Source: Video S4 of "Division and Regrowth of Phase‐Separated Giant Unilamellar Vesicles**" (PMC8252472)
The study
The authors work with giant unilamellar vesicles (GUVs), micron-sized artificial compartments enclosed by a single lipid bilayer. No living cells are filmed. Some lipid mixtures separate into a liquid-ordered (lo) and a liquid-disordered (ld) phase. The authors study how to divide such vesicles and how vesicles might be grown again afterwards.

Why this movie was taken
It belongs to the regrowth part. Single-phase lo and ld GUVs were made separately, each with its own dye, mixed in an observation chamber, and given 10 mM CaCl2. Composite confocal fluorescence: green is the 488 nm-excited label (Atto488-DOPE in the video description; the main text says carboxyfluorescein, for lo GUVs); yellow/orange is LissRhod PE (561 nm), for ld GUVs. Single panel. The printed clock reads 0 sec in the first usable frame and 116 sec in the last; many frames are repeats. Whether zero is the moment of calcium addition is not stated. Scale bar 20 µm.

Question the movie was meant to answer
How, if at all, do differently labelled single-phase vesicles interact in the presence of calcium, and where is each dye found over time?

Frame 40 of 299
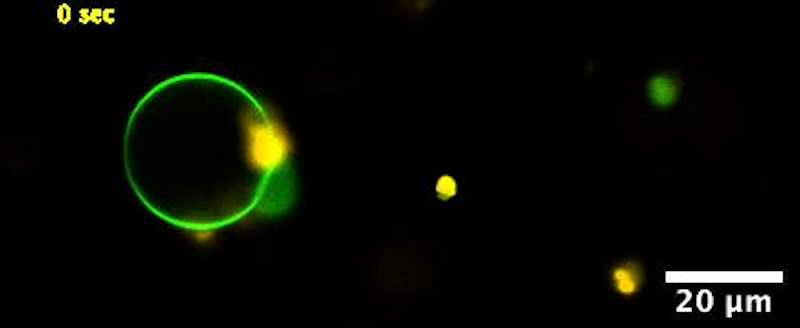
These synthetic cells are giant unilamellar vesicles, each a water-filled compartment enclosed by one fluid lipid bilayer. Those made from liquid-ordered (lo) lipids carry the 488-excited label, and those made from liquid-disordered (ld) lipids carry LissRhod PE. Intact bilayers rarely merge on their own, because hydration and often charge repulsion hold them apart. In other lipid systems, calcium binds phosphate headgroups, strips water from them and bridges opposing membranes, which can lead to adhesion, hemifusion (outer leaflets only) or full fusion. The experiment asks whether calcium lets ld vesicles feed membrane into lo vesicles, a possible route to regrowth after division; LissRhod PE appearing in an lo membrane would be evidence of lipid transfer.

At clock zero, one lo vesicle about 26 µm across is taut and round. Its label outlines the bilayer and leaves the lumen dark, so here it reports membrane rather than contents. A compact LissRhod-rich body, probably one or more small ld vesicles, sits against its flank beside a smaller lo-labelled body, while other small vesicles lie free. The large vesicle's rim shows no obvious LissRhod PE away from these contacts, so the two lipid pools look largely unmixed. The bodies appear docked, but blurred overlap at the contact cannot exclude hemifusion already under way.

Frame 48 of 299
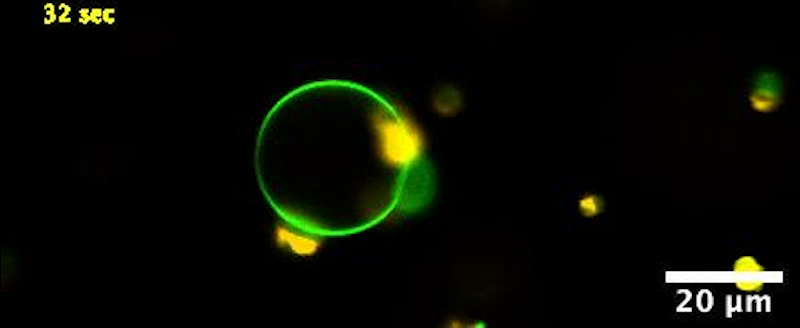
Contact between the vesicles has held for 32 s without visible lipid mixing. The large lo vesicle drifts with its LissRhod-rich and lo-labelled neighbours still attached, so they are adhering rather than merely passing. Its membrane is flattened against the smaller lo body, a qualification to my earlier "round", as expected when adhesion pulls a flexible bilayer into a contact patch; calcium bridging is a plausible cause.

A second ld body beneath the vesicle shifts along its surface relative to the other two and sharpens markedly by 28 s, beside a thickened band of lo label. It probably moved into the focal plane, so its brightening is not evidence of fusion. The distant lo vesicle also gains an ld partner by 28 s, through docking or by turning to reveal one.

LissRhod PE stays confined to these bodies, and the large vesicle's diameter is essentially unchanged. Full fusion would let the dye spread around the rim within seconds to tens of seconds, unless it were excluded from lo membrane.

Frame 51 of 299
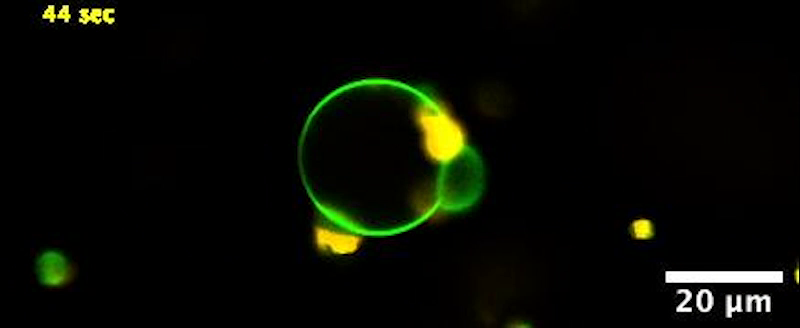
The vesicles remain docked as separate compartments, with no visible lipid transfer by 44 s. The large lo vesicle and its partners drift together while free ld vesicles drift the same way, so chamber flow probably carries them and the contacts withstand it.

The smaller lo body now shows a labelled outline, probably as its equator nears focus, identifying it as a vesicle. A nearly straight membrane wall separates it from its large neighbour, so these two have not fully fused. This wall is no brighter than the free rim, although two stacked bilayers should carry more label. A single-bilayer hemifusion diaphragm could explain that, but the large vesicle's opposite side is also dim, so focus or dye orientation may be responsible.

The ld body at the junction looks sharper and more elongated, probably from focus or rotation. LissRhod PE still does not spread around the large rim, and vesicle size is essentially unchanged.

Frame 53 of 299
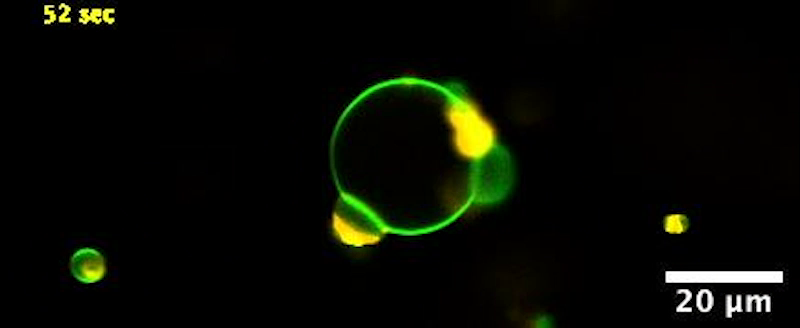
The lower partner now looks like a vesicle with two membrane regions, so my earlier label "ld body" was too simple. Its LissRhod-rich cap faces outward, while a zone with faint lo label lies between the cap and the large vesicle. Lipid exchange or fusion, then demixing, could produce this arrangement, but so could an overlapping lo and ld pair; no merger was seen.

The wall between this partner and the large vesicle has become clearer and meets the free rim at sharp corners, as expected when adhesion or hemifusion tension reshapes both membranes. It is brighter than the free rim, which fits two stacked lo-labelled bilayers, though a tilted wall would also look thick.

A small LissRhod-positive spot, faint at 44 s, strengthens on the large rim away from the partners. It may be an ld patch in the membrane or a tiny docked vesicle. The free lo vesicle seen earlier with an ld partner has drifted away; a second one, arriving from upstream since about 36 s, now also shows LissRhod within its outline, so lo-ld pairing is not unique to the large assembly. The large vesicle's size is unchanged, so measurable growth is not evident.

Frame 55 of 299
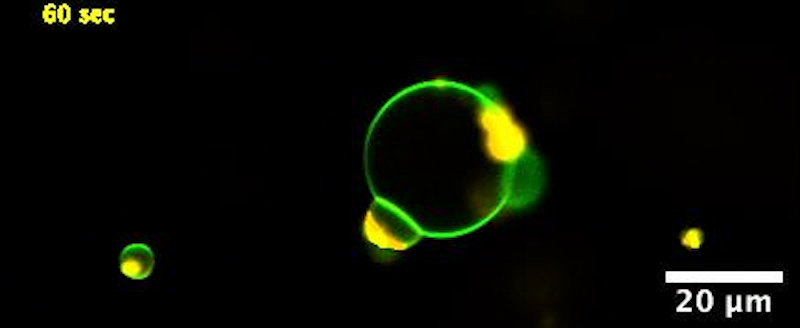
The lower partner increasingly looks like one vesicle with two membrane domains. By 60 s a thin lo-labelled side wall runs from the corner of the contact to the edge of its LissRhod-rich cap, so lo and ld membrane appear to meet along a continuous outline. That strengthens the mixed-vesicle reading over an overlapping pair, though a tightly adhering pair is still possible. If it is one bilayer, lo and ld lipids probably joined before this interval and stayed demixed, because mixing them costs energy at the phase boundary.

The bright wall still separates its lumen from the large vesicle's, bowing slightly inward to the latter, as higher pressure in a smaller compartment could produce.

LissRhod PE has not spread around the large rim; the small rim spot weakens and returns, so it shows no steady accumulation. The distant lo vesicle's ld body shifts around its periphery but stays attached, consistent with tumbling. The large vesicle has not measurably grown.

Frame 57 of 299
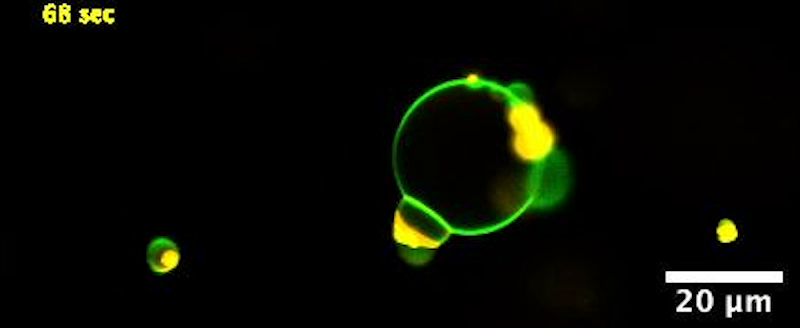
The assembly keeps its contacts and its separate lipid pools through 68 s, and the lower partner now looks like part of a chain. A faint lo-labelled body shows more clearly beyond its LissRhod-rich band, so my "outward-facing cap" was incomplete: ld membrane lies between two lo-labelled regions. These could be domains of one fused vesicle, or a further lo vesicle docked on the ld surface. The band's abrupt straight outer edge may be a scanning effect, so it cannot be read as a phase boundary.

The small LissRhod spot on the large rim now protrudes slightly outward, favouring a tiny docked ld vesicle over a flat patch within the bilayer, although a budding ld domain remains possible.

The bright wall still closes off the large lumen. LissRhod PE has not spread around the rim, and the large vesicle has not measurably grown. The distant lo vesicle's ld body moves around it while staying attached, again fitting tumbling.

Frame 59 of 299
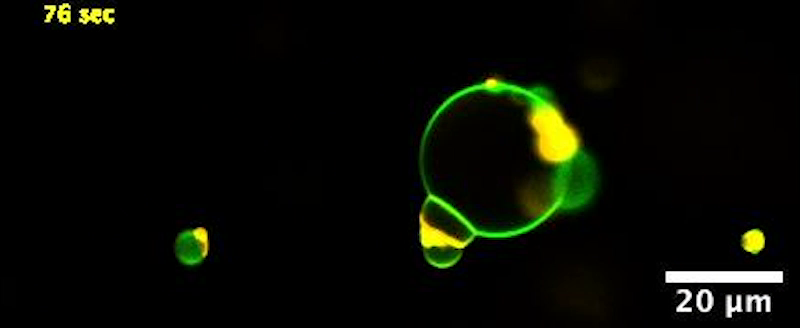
The lower partner now reads best as a lo–ld–lo chain of adhering compartments. Its outermost body has gained a curved lo-labelled outline around a dimmer interior by 76 s, so it is probably a vesicle turning or moving into focus rather than newly formed. The LissRhod-rich band spans the full width of the chain, with a sharp edge facing the inner lo compartment. In a thin optical section, domains of a single bilayer should mark mainly the outline, so this favours an ld vesicle squeezed between two lo vesicles and weakens my one-vesicle reading, although a tilted domain seen obliquely remains possible. The band's straight outer edge stays at one image height, supporting a scanning effect.

On the distant pair, LissRhod changes from a spot within the lo outline to a side crescent, consistent with tumbling or an ld body wetting the lo surface. The large vesicle keeps its size, its closed contact wall and a rim without spreading LissRhod PE, so growth by ld lipid uptake is still not evident.

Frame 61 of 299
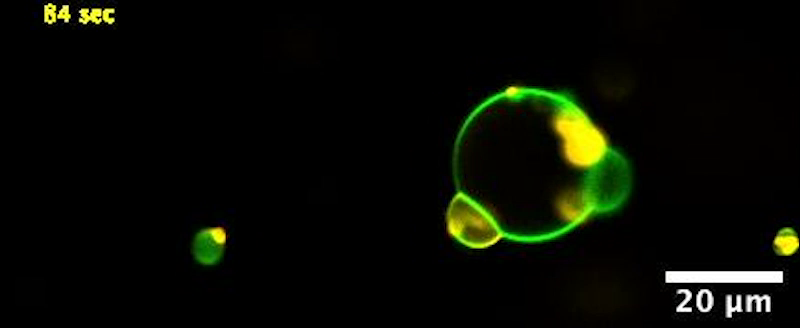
By 84 s the partner behind the contact wall carries both labels around its outline, where at 80 s a dense LissRhod-rich band lay between two lo-labelled compartments. Lipid mixing between ld and lo membrane after calcium-assisted merging would produce this, and lateral diffusion could complete it within about 4 s. The view changed in the same step, however. The outermost lo body drops out of sight, the chain looks a third shorter, an ld body on the opposite flank of the large vesicle brightens about twofold and the small rim spot shifts, so the assembly probably tilted or moved through the section. Much of the band may have left the section rather than dissolved, and ld membrane pressed tightly onto lo membrane could also give a two-label outline. Mixing is likely, but when it began, and whether by fusion or hemifusion, stays open.

The wall to the large vesicle persists and looks tinged with LissRhod PE, consistent with dye on the partner's side. The large vesicle's free rim remains lo-labelled, so no transfer to it is evident, and its imaged outline, about 25.4 µm across, has not grown.

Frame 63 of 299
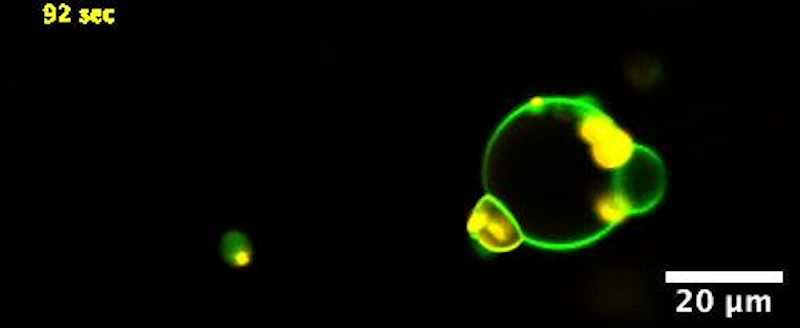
The partner keeps both labels around its outline from 84 to 92 s, so lo and ld lipids probably share its membrane, yet it has not passed lipid on to the large vesicle. If the two were hemifused or fused, LissRhod PE should by now extend several micrometres along the large rim from the contact corners. Instead that rim stays lo-labelled right up to the corners and the wall persists, which favours adhesion alone, although lo membrane may exclude the dye.

Compact LissRhod-rich material returns at the partner's outer side and inside it, and a faint lo-labelled body reappears beyond that edge. The ld band and outermost lo vesicle of the earlier chain had therefore probably tilted out of the section at 84 s rather than being consumed, though folding of excess ld membrane could add to the brightening.

The opposite lo partner and an ld body beside it sharpen while the large vesicle's outline narrows from about 26 to 25 µm. The section is probably leaving its equator, so the outline is becoming a poor guide to its size.

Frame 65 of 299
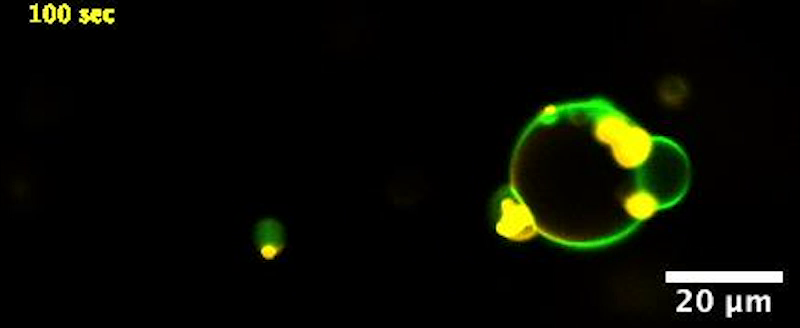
The large lo vesicle now appears to be receiving ld lipid from its mixed-label partner. By 100 s, LissRhod PE tints the large rim on both sides of the contact, strongest at the corners and fading over roughly 5-7 µm, while lo label beside the lower corner falls by about a third or more. Entry begins on one side: the upper flank next to the contact is already tinted at 96 s, when the rim below is not. The gradient fits diffusion in a fluid membrane over a few seconds. Glow from the partner may add to it, and a LissRhod haze along the inside of the same flank suggests that some ld membrane also lies just outside the section. My previous preference for adhesion alone is weakened.

The contact wall persists but is shorter than at 96 s, so joining of the lumens is not visible. Hemifusion, with outer leaflets continuous, would explain lipid passage without content mixing; a small fusion pore outside the section is also possible.

Meanwhile dense LissRhod-rich material fills the partner's lumen. The large vesicle's outline has narrowed to about 24 µm as the section leaves its equator, so folding, tilting and a change of level cannot be separated, and growth cannot be judged.

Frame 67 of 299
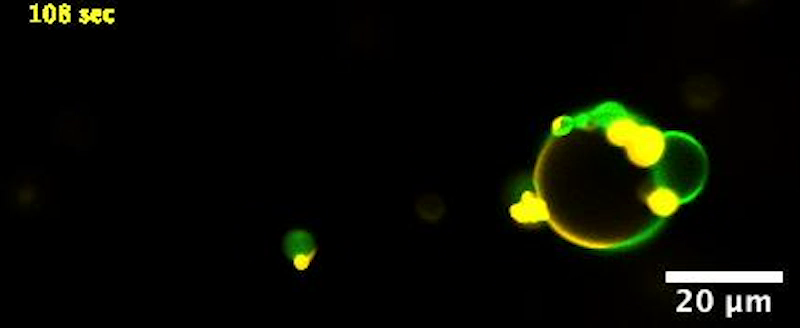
The large lo vesicle has now taken up lipid from its mixed-label partner. By 104 s LissRhod PE runs roughly 10 µm along the rim on each side of the contact, too far for the partner's glow to explain. This arrival within about 4 s fits diffusion through a continuous fluid membrane, although the section is also still moving off the equator.

From 104 to 108 s the dye barely advances, and lo label still dominates the far rim. At the vesicle's base the change from LissRhod PE to lo label narrows from about 8 to 5 µm instead of spreading, so the incoming lipid may be forming an ld domain. Lo label in the new arc has dropped by about nine tenths. In nanoparticle-fused lo and ld vesicles, rhodamine lipid likewise entered part of the lo vesicle during hemifusion, and the lo marker first halved and was then excluded there (PMC10257014).

The straight contact wall has given way to a rounded rim and the partner is now a compact, irregular remnant. Full fusion would do this, but hemifusion with a tilted or collapsed partner remains possible.

The other large ld bodies stay compact, so visible transfer is confined to one contact. Lo-labelled membrane near them looks lumpier, as more docked vesicles come into view. The outline, now about 23.5 µm, says nothing about growth.

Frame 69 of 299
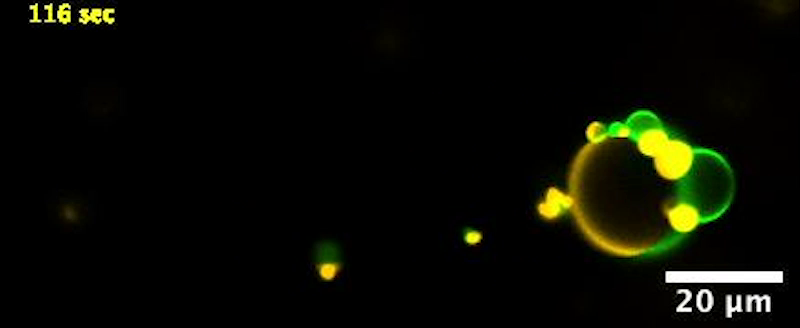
The large lo vesicle now holds LissRhod PE around roughly half its visible free rim, and the acquired lipid seems to be settling into a domain. From 108 to 116 s the dye fills the upper flank as far as the small docked vesicle, while its border with lo-labelled membrane at the base barely moves and becomes sharper. Diffusion alone should have blurred that border, so a stable ld-lo phase boundary is likely, though unproven. Lo label is very weak in the LissRhod-rich arc; exclusion of the label from ld membrane could explain this, as could energy transfer to rhodamine if the label is Atto488-DOPE.

The fused partner's remnant looks smaller and joins by a narrow neck, consistent with lipid draining into the rim, or with tilt. The small vesicle at the arc's upper end also becomes LissRhod-rich, through lipid exchange or rotation.

The other large ld bodies stay compact. The imaged outline has shrunk from 26 to about 22 µm and its rim has broadened. If the vesicle is still a 26 µm sphere, the section now lies some 7 µm from its equator, so lipid uptake is evident but growth cannot be measured, and part of the upper-flank gain may be ld membrane coming into the section.

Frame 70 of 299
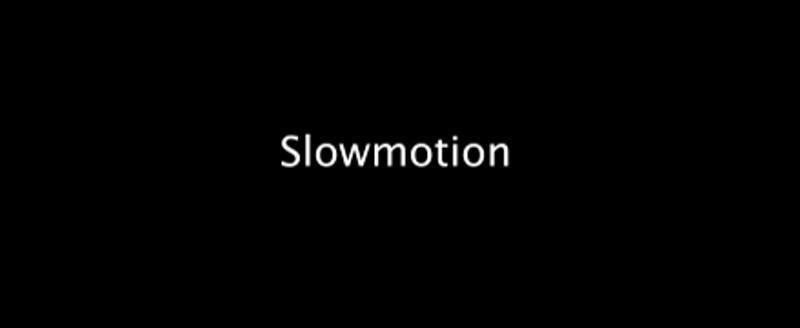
The vesicles are not shown here: a title card announcing slow motion replaces them, so this interval says nothing new about their membranes, and the blank field does not mean that the vesicles or their dyes were lost. The state at 116 s stands as the last evidence. The large lo vesicle carries LissRhod PE along roughly half its visible rim, next to a stretch that keeps its lo label, while its other ld partners remain compact. That supports lipid transfer and probably separate ld and lo domains, but not measurable growth.

The following section is probably a slowed replay of the same vesicles. If so, any fusion in it is the event already described, not a second one. Replaying the same images, about 4 s apart, could help check the order of contact, dye spread and loss of the contact wall, but could not reveal faster steps such as hemifusion or pore opening.

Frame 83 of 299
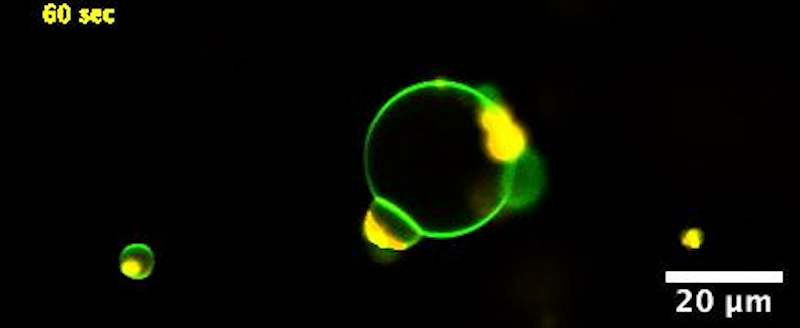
The replay confirms that this is the same assembly, now back at 60 s, so the LissRhod PE missing from the large lo vesicle's rim shows its state before transfer, not dye being lost or lipids demixing. The lower partner is docked behind an intact wall, and the rim stays lo-labelled right up to both contact corners. With the outcome known, this looks like a long-lived docked state: contact lasted tens of seconds before dye entered the rim at 96-100 s and spread within a few seconds. Merging the bilayers, rather than docking or diffusion, was therefore probably the slow step. In another vesicle system, lipid mixing began about 23 to 150 s after contact, later when the membrane was tenser (PMC7615193), so such a lag is ordinary.

The partner's side wall next to one corner already looks faintly tinged with LissRhod PE between the ld-rich crescent and the large vesicle. If this is not glow from the crescent, lo and ld lipids were already sharing that membrane, and the two-label outline at 84 s does not mark the first mixing. The crescent's smooth inner edge fits an ld domain, but also a tightly pressed ld vesicle.

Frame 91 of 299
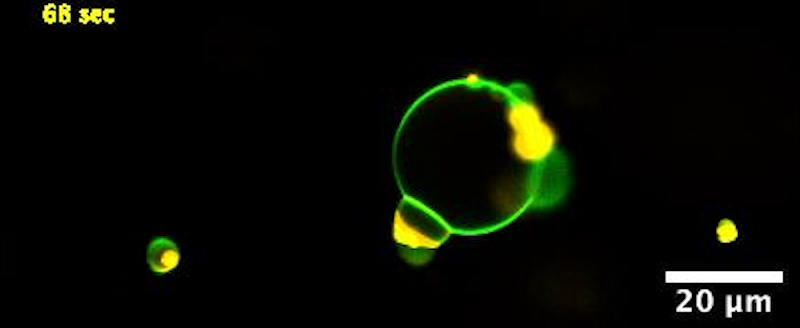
The docked state simply persists in this replayed stretch: from 60 to 68 s the vesicles drift together, with no new lipid transfer to the large lo vesicle. The contact wall keeps its length of about 10 µm and its sharp corners, so adhesion is neither spreading nor peeling, probably because calcium-mediated attraction and membrane tension are balanced.

The partner's side wall keeps its faint LissRhod PE tint at all three time points, close to one contact corner, so the tint is not flicker. This modestly supports ld and lo lipids already sharing the partner's membrane before 80 s, although glow from the neighbouring ld-rich band remains possible. The large rim beyond that corner stays lo-labelled. If the tint is real, the partner mixed its lipids first and fused with the large vesicle later, two separate steps.

The band's inner edge becomes straighter as the assembly drifts, which could reflect a small tilt and does not settle whether it is a domain or a pressed ld vesicle.

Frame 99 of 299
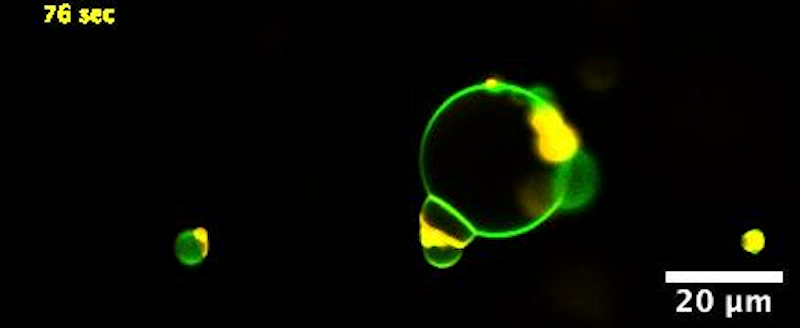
The lower chain stays docked from 68 to 76 s, with no sign that ld lipid is entering the large lo vesicle about 20 s before its rim first takes up LissRhod PE. The contact wall keeps its corners and inward bow, so the two lumens remain closed to each other.

The partner's side wall keeps its LissRhod PE tint at 68, 72 and 76 s, roughly twice the level on the free rim just beyond the corner. This still supports ld and lo lipids sharing the partner's membrane, although glow from the saturated band cannot be excluded. On the opposite side the ld band tapers along the partner's outline toward the large vesicle; this could be ld membrane continuous with lo membrane, or an ld vesicle wetting the lo surface.

The band's straight outer edge again stays at one image height while the assembly drifts, yet vesicles crossing that height show no comparable break in LissRhod PE. Simple signal loss along scan lines therefore explains it poorly, and its origin remains open. Beyond it, the outermost lo body regains a sharp outline, probably by focusing or turning.

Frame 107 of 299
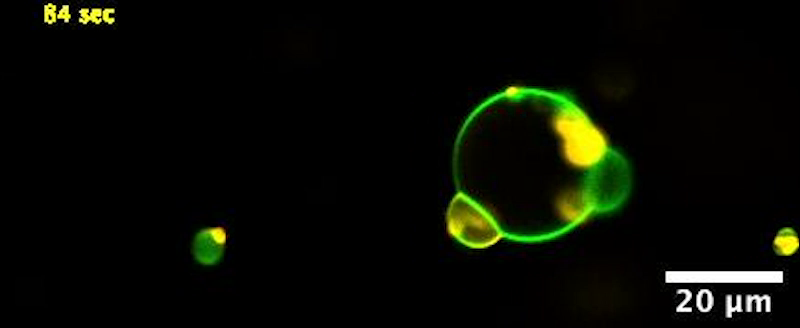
The lower chain changes in two steps between 76 and 84 s, and only part of this need be lipid mixing. The ld-rich band is smooth-edged at 76 s, but by 80 s it bulges irregularly into the partner's lumen. At 84 s the dense band is out of view, leaving one rounded compartment with both labels around it and faint, uneven LissRhod PE inside. The bulge could be ld membrane losing tension or starting to fuse and fold inward, though movement during the scan could also roughen its edge. The note on an unchanged dense band at 80 s missed this step.

From 80 to 84 s the section itself probably shifted or the assembly tilted. An ld body on the large vesicle's opposite flank brightens about twofold, the lo partner beside it starts to sharpen, and the small docked vesicle and the contact move closer along the rim. The vanished band and outermost lo body therefore need not have fused. The two-label outline still favours ld and lo lipids sharing the partner's membrane.

The wall to the large lo vesicle keeps its length of about 10 µm while taking on a slight LissRhod PE tint, and the rim beyond stays lo-labelled, so transfer to the large vesicle has not begun.

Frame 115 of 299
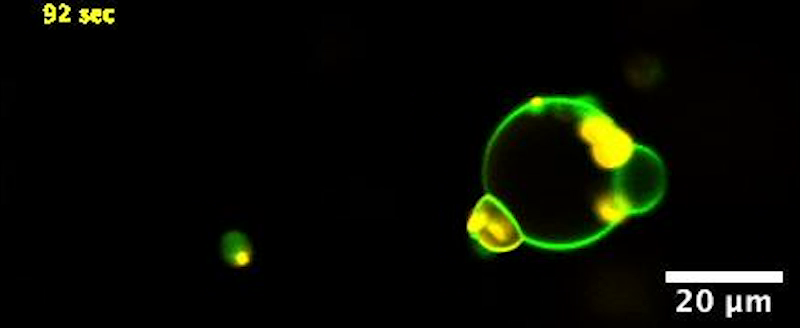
The large lo vesicle is still only docked to its mixed-label partner at 92 s, with LissRhod PE stopping at the contact corners. The wall stays intact and richer in lo label than the partner's outer outline, as expected if the large vesicle's lo bilayer is stacked against a mixed one. I earlier allowed that lo membrane might simply exclude the dye, but the rim takes up LissRhod PE within the next 8 s, so a missing membrane connection is now the likelier reason.

Inside the partner, LissRhod-rich material brightens from a faint streak at 84 s to a distinct strand by 92 s, alongside a growing patch on its outer side. Dense LissRhod-rich material had covered a similar area at 80 s, and the outermost lo body reappears beyond it, so this is best read as the earlier ld band returning to the section after tilting out. Folding of excess membrane remains possible. Both labels nevertheless persist around the outline, which still supports shared lipids there.

The large vesicle's outline narrows slightly, to about 25 µm, while its opposite partners sharpen. The section is drifting off its equator, so its size is not being measured.

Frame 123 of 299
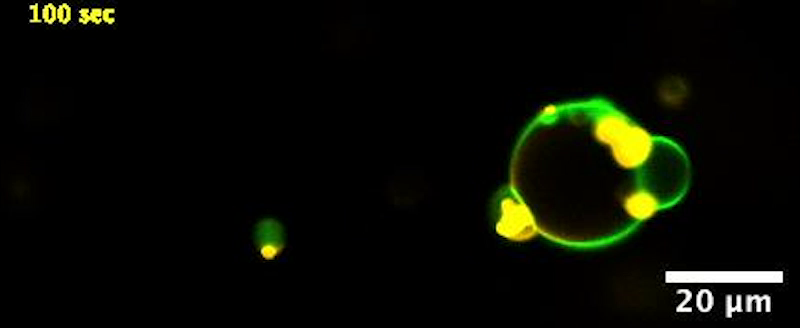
The mixed-label partner begins to share lipid with the large lo vesicle at about 96 s, first on one side. By 96 s LissRhod PE already tints the rim on the upper flank beside the contact, while the rim below stays lo-labelled and the wall still spans about 10 µm. By 100 s the dye extends 5-7 µm along the rim from both corners. Such spread within 4 s implies diffusion of a few µm²/s, typical of fluid bilayers. Entry on one side before the other suggests that the membranes joined near the upper corner, or at a site outside the section.

The partner's LissRhod-rich strand is a dense mass across its outer half by 96 s. I described compaction and transfer as simultaneous, but most of the compaction came first, or the mass came into the section first. The lo-labelled wall shortens to roughly 8 µm, so it may be peeling, shrinking as a hemifusion diaphragm, or being cut at another level, because the large vesicle's outline shrinks from 25 to 24 µm in the same step. A faint lo outline beside the mass also makes some reorientation likely. The lumens have not visibly joined, and growth cannot be judged.

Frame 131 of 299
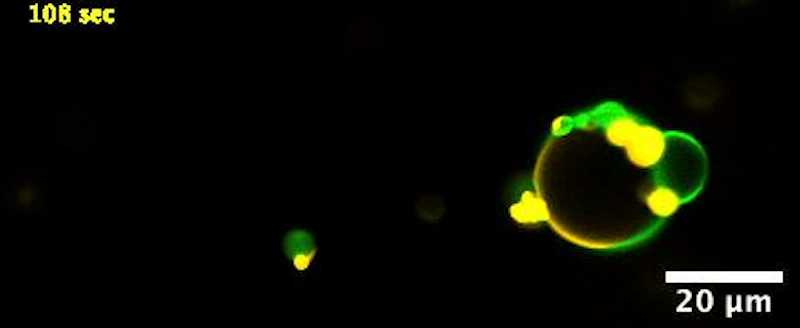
The large lo vesicle takes up most of the visible LissRhod PE in one quick step between 100 and 104 s, and then the spread nearly stops. The dye reaches about 10 µm from the contact, but by 108 s its border at the vesicle's base has hardly moved and has sharpened from about 8 to 5 µm, while the upper flank gains a little more. Sharpening fits lipids separating at an ld-lo phase boundary better than a supply running out.

Within the same 4 s the partner shrinks to a compact remnant and the straight wall rounds into the large rim. However, a short lo-labelled stretch still runs beside the remnant at 108 s and no open neck is visible, so full fusion is not established. In other work with calcium, giant vesicles often mixed lipids without opening a pore, and cholesterol-containing ones resisted full fusion (PMC13507246), which keeps hemifusion a serious reading.

The partner had only roughly a tenth of the large vesicle's membrane area, so complete uptake would widen it by about 5% at most. The imaged outline instead narrows from 24 to about 23 µm because the section is leaving the equator, so it cannot test growth. Lumpier lo membrane near the other partners may be docked vesicles coming into view.

